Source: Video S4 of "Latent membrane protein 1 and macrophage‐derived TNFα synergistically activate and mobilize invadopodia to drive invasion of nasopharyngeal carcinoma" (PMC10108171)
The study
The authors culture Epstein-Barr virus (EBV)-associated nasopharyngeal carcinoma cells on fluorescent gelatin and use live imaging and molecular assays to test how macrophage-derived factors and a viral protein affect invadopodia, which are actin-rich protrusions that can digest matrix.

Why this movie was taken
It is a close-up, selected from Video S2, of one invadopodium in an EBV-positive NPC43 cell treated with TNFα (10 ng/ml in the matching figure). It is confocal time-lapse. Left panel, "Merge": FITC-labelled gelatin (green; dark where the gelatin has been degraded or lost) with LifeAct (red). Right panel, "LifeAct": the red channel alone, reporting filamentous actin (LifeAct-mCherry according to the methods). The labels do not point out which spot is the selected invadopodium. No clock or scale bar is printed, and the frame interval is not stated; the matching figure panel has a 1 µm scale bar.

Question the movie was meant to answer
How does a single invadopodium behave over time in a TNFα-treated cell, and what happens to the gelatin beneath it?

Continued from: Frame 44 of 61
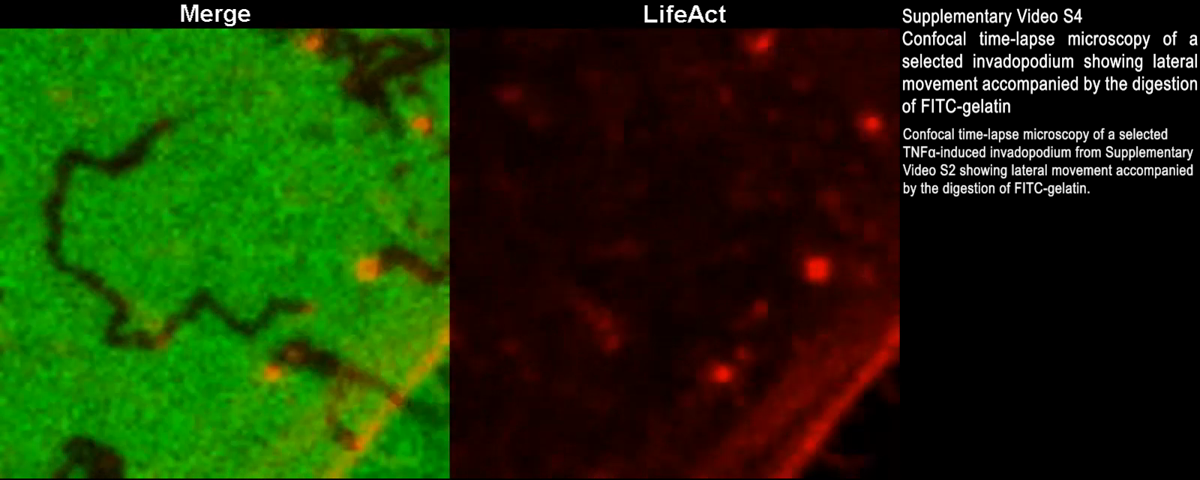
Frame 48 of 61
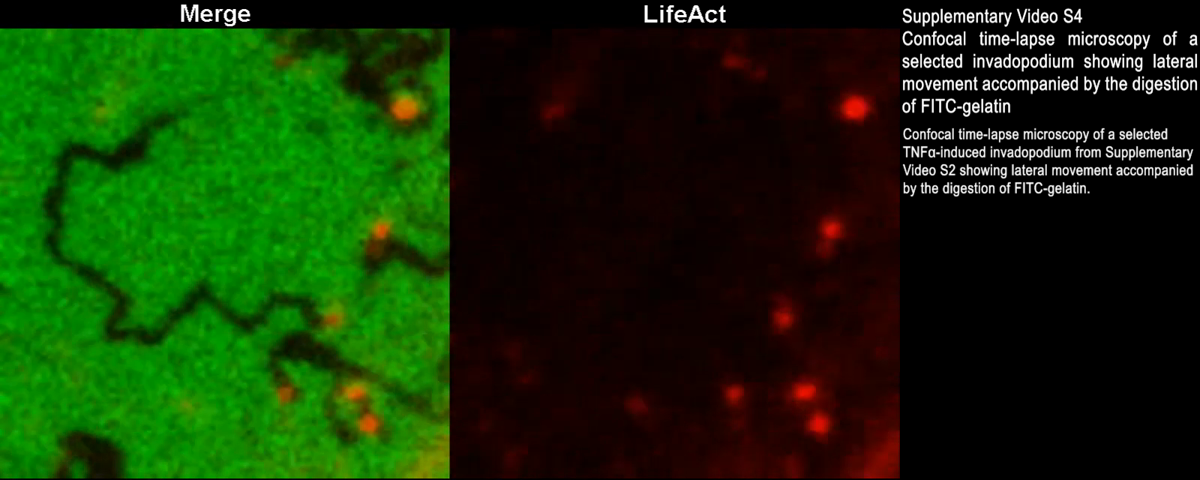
The first invadopodium rebuilds its LifeAct into a compact core, and its groove then advances by one to two core-widths. The core ends dimmer again, so actin assembly and loss probably alternate while the structure, and its protease activity, persist. Its larger neighbour also brightens, then turns toward the lamella and shrinks, with a new dark branch following it.

Beside the cable, a dense actin focus grows into a curved body, which then gives way to two separate cores. Splitting of one invadopodium is the simplest reading, though two merged neighbours could have separated. The darkened gelatin at their flank is the small pit cut earlier by the fourth core, so the cell has built new actin at the rim of ground it had already digested, and clearing resumes there. The core that entered from outside elongates, leaves a weaker focus behind and moves on, its track following.

The cable shifts outward and leaves the field as faint LifeAct fills the formerly actin-free area, so the margin there is advancing, as the wider companion movie also shows. The old tracks stay fixed.

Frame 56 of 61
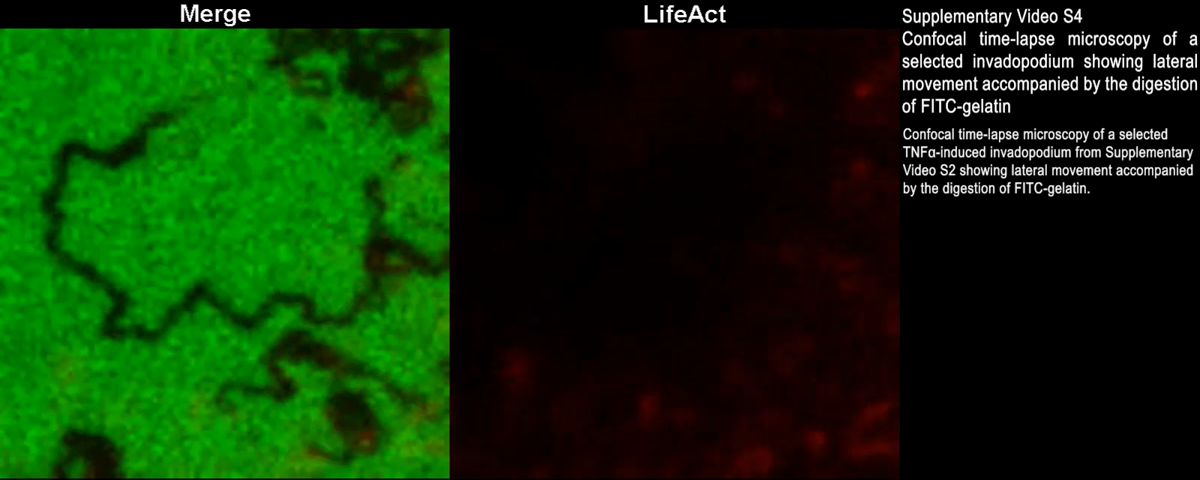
The invadopodia in this field lose their actin cores, most likely because this part of the cell is withdrawing or lifting off the gelatin. Diffuse LifeAct falls first over the first groove, to the level seen outside the cell, and stays higher on the lamella side. In the wider companion movie this field lies at the thin, receding side of the cell, while several cores a short distance away under the same cell stay bright. Bleaching or a whole-cell collapse of invadopodia would not spare them. Lost contact or focus, local depolymerisation, or both could dim the cores.

Before fading, the first core becomes a small cluster, then compact again, then a faint bent strand, while its groove turns and lengthens. A weak focus left by the core that entered from outside cuts a short branch toward it, so their tracks meet from both sides. A thin branch lengthens behind the larger neighbour, and the ground around the split pair merges into one cleared patch with a short hook beginning beside it. Protease left on the membrane or released nearby may finish this digestion.

One core beside the large cleared patch stays bright after most others become arcs or weak foci. The brief diffuse patch that opens no pit is the edge of a ruffling mass sweeping past in the wider view. The grooves keep their shape without cores above them.

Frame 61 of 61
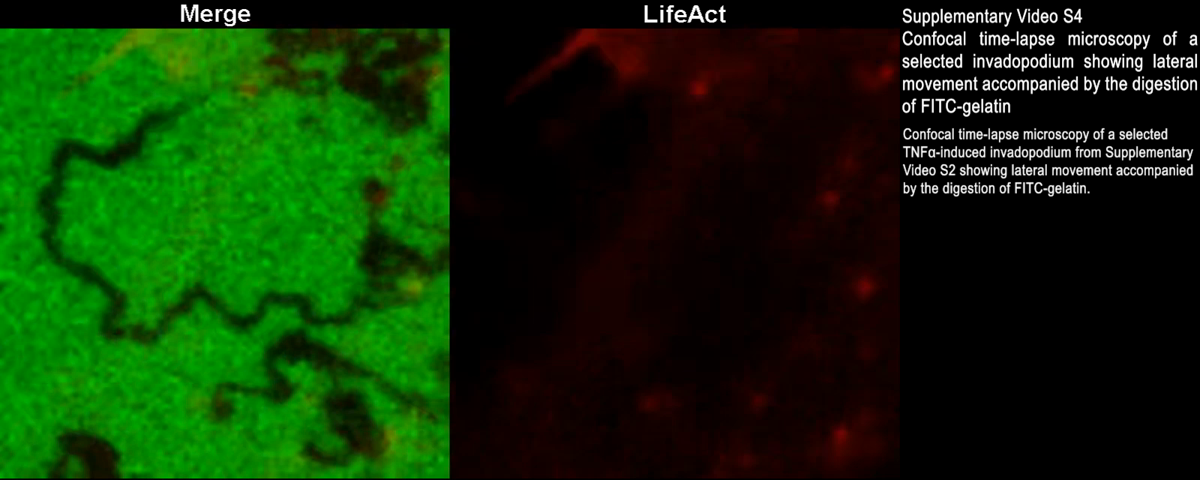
The cell re-covers part of this ground and actin cores reappear with it. A spiked, concave LifeAct margin spreads in from the side beyond the first groove; in the wider companion movie it is a ruffled front of the same cell. Behind it, diffuse LifeAct returns, and a bright core appears over FITC signal beside the large cleared patch, then dims. On the lamella side, a two-lobed patch forms by the thin branch left by the core that entered from outside, then gives way to a small focus at the branch tip, and another core appears beside the junction of tracks. Renewed Arp2/3-driven assembly and restored contact with the gelatin probably both contribute. No core can be confidently identified as the first invadopodium.

Clearing continues locally: the junction darkens and broadens, and the hook beside the split pair's patch lengthens. The new margin lies over intact gelatin and leaves no pit.

The first groove keeps its shape where much of it now lies outside the cell, so it is lasting damage to the matrix and a record of a long-lived, travelling protease source whose actin fluctuated.

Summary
In this carcinoma cell, actin cores act as moving sites of matrix digestion. At frame 1 a compact LifeAct core sits over gelatin with no visible loss; by frames 2–3 a pit opens at its flank and a faint tail of weakened FITC runs behind it, so the core had probably already travelled before filming. Through frames 7–50 it makes repeated turns over roughly 35–40 core-widths, and a narrow groove follows it and stays fixed in the gelatin. Its actin is probably renewed as it moves, with MT1-MMP the likely protease, though neither is labelled. Further cores appear from frame 18, some assembling in view and others entering already trailing cleared gelatin. Two appear to fuse (frames 34–37) and one body appears to split (frames 46–48). The marginal cable and lamella are rebuilt repeatedly without carving tracks, so actin alone does not predict digestion. The first core weakens by frame 44, recovers by 48, loses its compact form after 50 and is gone by 54, as this side of the cell withdraws or lifts. The cell partly re-covers the ground by frame 61, while cleared gelatin persists.

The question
The movie answers this clearly for most of the journey. A single invadopodium moves laterally, changes heading and fluctuates in actin, while the gelatin beneath and behind its path is lost as a continuous groove. Frames 9, 22 and 40 show the groove growing with the core; frame 61 shows it retained. Where the core first assembled is not seen. Its end is only partly answered, because loss of contact or focus cannot be separated from disassembly. The 61 frames hold 51 distinct images and match part of Video S2, captioned as 18 hours. If that caption covers the whole recording, images are about 5 minutes apart, this clip lasts a little over 4 hours, and the core moved about one core-width per image for at least 3.5 hours. Only the wider movie has a control: its vehicle-treated cell shows no gelatin loss, which agrees with a TNFα effect but is one cell. Without a protease inhibitor, the enzyme is untested.

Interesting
1. Gelatin loss usually trails the core, and grooves lengthen while cores dim (frames 9, 44, 52). Protease may outlast the actin that positions it. I am confident of the lag, less of the cause. Image tagged MT1-MMP with LifeAct and gelatin, with and without an MMP inhibitor.

2. The first core never visibly crosses its own groove, although a weak focus revisits another core's track and a new core forms at the rim of an old pit (frames 45–48). Intact matrix may bias steering, but a persistent random walk could look similar. In Src-transformed fibroblasts, losing the scaffold liprin-α1 slows invadosome movement without shortening persistence, and reduces digestion [PMC5773524], so motility itself may set how much matrix is cleared. Confidence in steering is low. Compare many tracks with simulations, offer pre-cut or crosslinked gelatin, and deplete liprin-α1 here.

3. Most cores in this field fade by frame 56, yet others under the same cell stay bright in Video S2, and diffuse LifeAct fades from one side. Whether an invadopodium ends may therefore depend on whether the cell keeps contact above it. I am fairly confident that the loss is regional, and unsure whether cores disassemble before or after the membrane lifts. Repeat with z-stacks and a membrane or reflection-contrast signal.

